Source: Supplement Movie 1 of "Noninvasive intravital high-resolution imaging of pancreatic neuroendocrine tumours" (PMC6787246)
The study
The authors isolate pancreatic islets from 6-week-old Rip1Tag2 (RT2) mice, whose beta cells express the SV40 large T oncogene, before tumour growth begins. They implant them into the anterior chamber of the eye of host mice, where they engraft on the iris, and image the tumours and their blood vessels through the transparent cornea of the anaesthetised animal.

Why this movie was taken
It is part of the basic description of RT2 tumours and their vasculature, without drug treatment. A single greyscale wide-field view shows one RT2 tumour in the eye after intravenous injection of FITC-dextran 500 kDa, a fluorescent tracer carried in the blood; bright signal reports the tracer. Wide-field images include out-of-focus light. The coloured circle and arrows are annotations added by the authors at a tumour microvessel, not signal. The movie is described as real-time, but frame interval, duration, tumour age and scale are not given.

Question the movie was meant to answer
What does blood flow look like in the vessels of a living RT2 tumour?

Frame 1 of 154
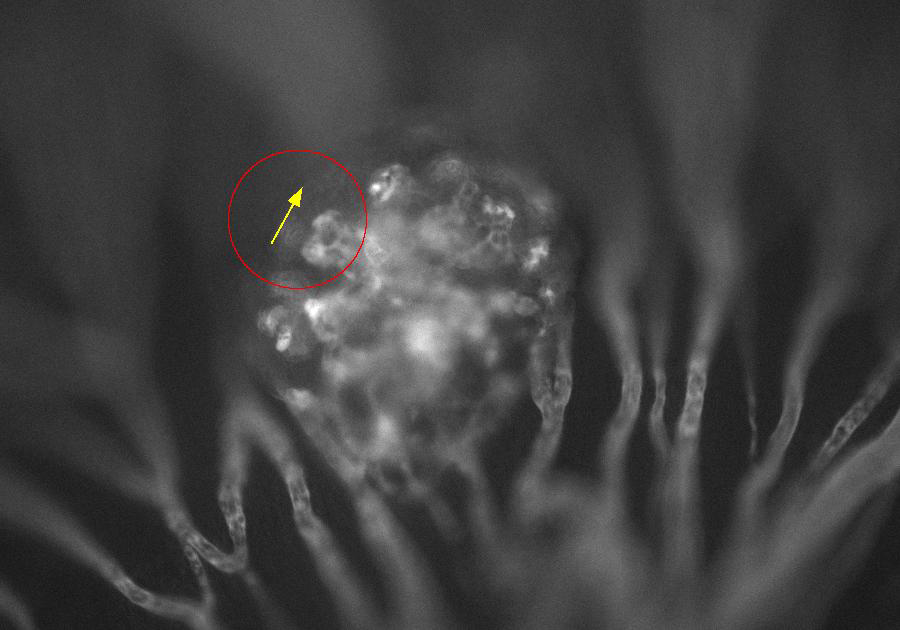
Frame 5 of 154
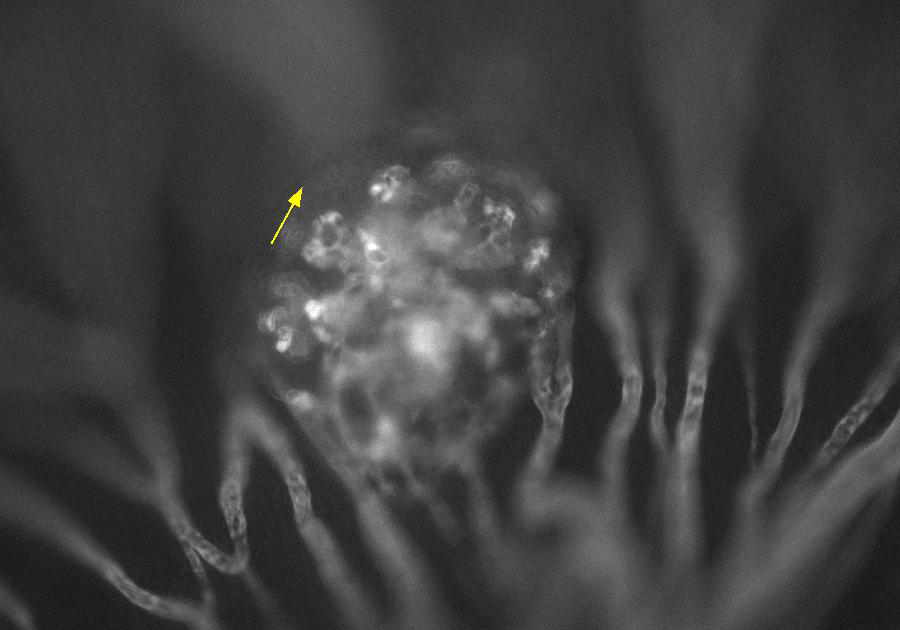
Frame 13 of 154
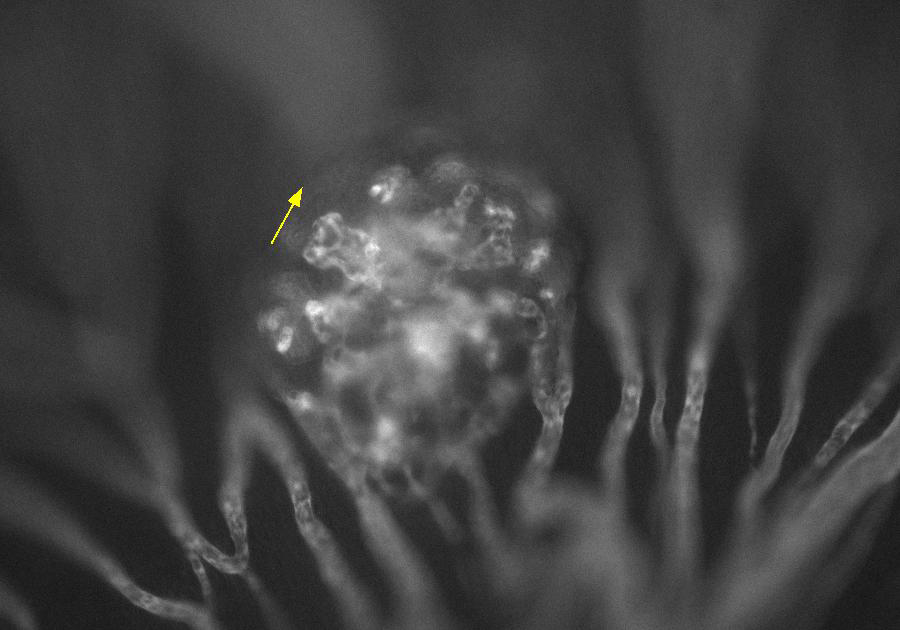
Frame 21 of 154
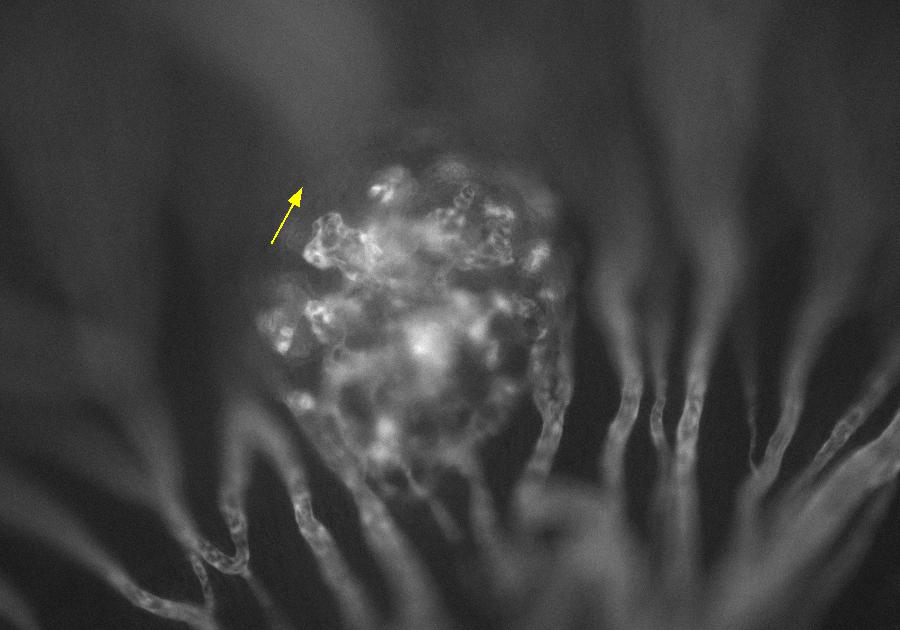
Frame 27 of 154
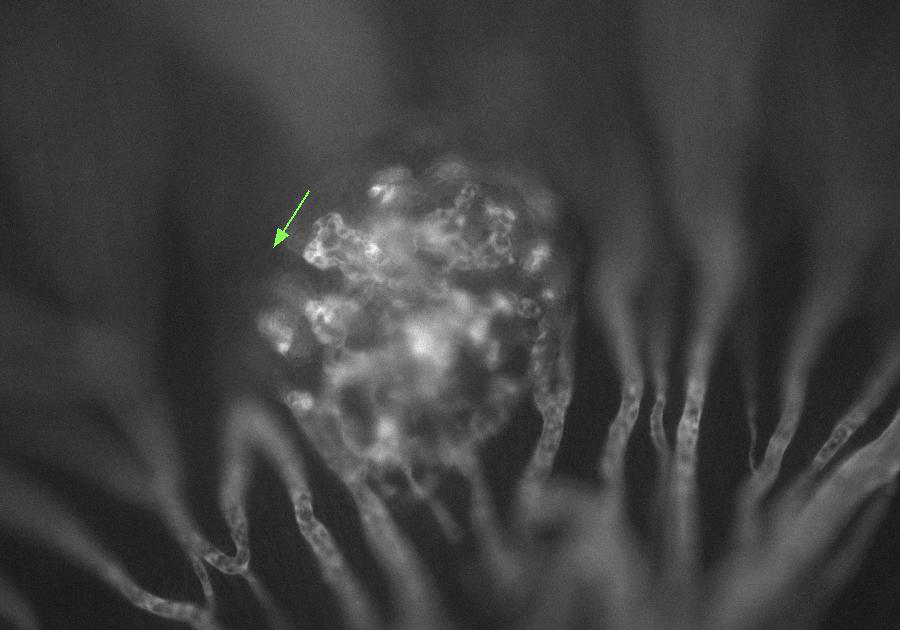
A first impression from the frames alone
One rim microvessel reverses flow three times at irregular intervals while other readable vessels keep their direction. Seen: the rim cluster's dark and bright patches move toward the far tip, turn near frame 24, turn again near 49 and a third time near 106, together with the authors' arrow. The phases last at least 23, then 25, 57 and at least 49 frames. The upper mesh keeps its direction and the iris vessels keep renewing. Established: a vessel linking two routes in a mesh can have nearly equal pressures at its ends, and alternating flow is known from other tumours. Inference: locally changing resistance, such as red cells plugging and clearing a branch, tips the segment; the unequal phases argue against a regular pulse. The authors annotated the switching, so its irregular timing and local confinement are the parts worth following.

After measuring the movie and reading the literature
Tumour vessel reverses as its outlet stalls
In one living mouse tumour, blood in a small looping vessel reversed direction three times, and all three times the short vessel it had been draining into froze or restarted within about one video frame, though which event drives the other is untested.

Blood in one small loop at the edge of this islet tumour changes direction three times. After drift correction, kymograph streaks along the loop turn at frames 23/24, 48/49 and 105/106. Median velocity is +3.3, -1.7, +2.9 and -1.4 pixels per frame in the four phases; fast values are near the aliasing limit, but the signs are clear. No cut or brightness step occurs at the flips. Slow tumour vessels nearby keep their direction, while many iris vessels are too fast to read. The first reader's observation stands with that limit. The reversal itself is the authors' point, made in text and legend.

What the passages read do not mention is the vessel next door. In forward phases the loop drains into a short segment near (372,252). That segment flickers during forward flow and freezes during reversed flow: frame-to-frame change is 19.7, 4.3, 16.1 and 4.0, against about 3.4 in nearby patches. Freezing or release falls within about one frame of 3 of 3 reversals. A map of the analysed field gives this as its strongest phase-locked site. Weaker sites lie on the loop, plus one unexplained at (441,281).

The simplest reading is a bridge. With the outlet open, blood crosses the loop and leaves; with it obstructed, blood entering at the upper junction runs back. The lower feeders flow the same way in all four phase maps. The irregular phases would then last as long as the outlet stays open or shut. This gives the first reader's plugging idea a definite place.

Cause is untested. Stall and reversal are not ordered by this frame rate, and some measurements point the other way: the loop was already slowing before the outlet changed at 2 of 3 flips. A pressure change might come first, with the stall as its result. Against that, the outlet stays still for 25 and at least 49 frames beside moving blood, which a passing balance of pressures would hardly sustain.

What blocks it is also inference. The two stalls hold different patterns, the second a ring with a dark centre that arrives at frames 104-105 and stays. This favours trapped blood elements but identifies no cell, and the block may lie out of view.

Capillary stalls are known in brain, and fluctuating flow is known in tumours. This is a new case of a known kind: one tumour, one loop, three events. None of the three other movies records flow.

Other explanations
1. A pressure shift elsewhere reverses the loop and the outlet stagnates as a result (about 20%). For: loop slowing leads at 2 of 3 flips. Against: 25 and at least 49 frames of near-noise standstill beside blood moving 1-2 px/frame would need a sustained near-exact balance.
2. Contractile wall cell or fold closing the outlet (part of the 25% above). For: islet pericytes regulate flow (abstract only). Against: lumen stays bright; no narrowing seen. Not excluded deeper down.
3. Red-cell redistribution at bifurcations without a stall (about 7%). Explains fluctuations, not a single frozen outlet.
4. Heartbeat or breathing (under 3%): unequal phases, neighbours do not reverse.
5. Splice, backward playback, focus or drift (under 2%): checks. The mirror test is mixed; the exclusion rests on continuous streaks and on neighbours keeping direction.
6. Frozen spot is a vessel turning away from view and its freeze a depth effect (about 3%): no focus step at the flips.

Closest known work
PMC6787246 (opened), nearest: same movie, reports alternating flow. Left as new: the stalled outlet and its timing at 3 of 3 flips.
PMC8754422 (opened): brain capillary stalls by leukocytes or pericytes. Same: transient arrest of a segment. Differs: brain disease; no matched reversal in a neighbour in passages read.
PMC2033835 (opened): tumour red-cell flux fluctuates over minutes; no single-vessel direction.
PMC6750893 (opened): red cells and flow fluctuation at capillary bifurcations; no outlet stall with reversal in passages read.
PMC8142941 (opened): islet microcirculation; no temporal reversal in passages found.
PMC2033822 (abstract only): intermittent flow and stasis in tumour venules.
PMC1324794 and PMC2921873 (recalled leads on reversal after occlusion and on tumour vessel flow) could not be opened. That an occlusion can reverse flow in neighbours is established general knowledge.

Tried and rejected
Cuts or duplicates at the flips: none; the 146-148 near-match is my own interpolation of odd frame 147.
Mirror-frame test for backward playback: mixed, not decisive alone.
Global flow change: controls (440,225), (500,225), (340,305) show no comparable sustained switch, though (340,305) has a brief bump (11.2) at flip 3.
Chance phase-locking: observed value exceeds circular-shift controls, but these overlap the true phases and there are only three events. The outlet was noticed before the map was made, so the map is a check and not a blind discovery.
Plug creep: not separable from control jitter.
A 4.6-frame rhythm in loop speed: from aliased velocities, not trusted.
Cell size: no scale.
Ten searches found no matched stall-and-reversal in tumours; they cover titles and abstracts of open papers only.

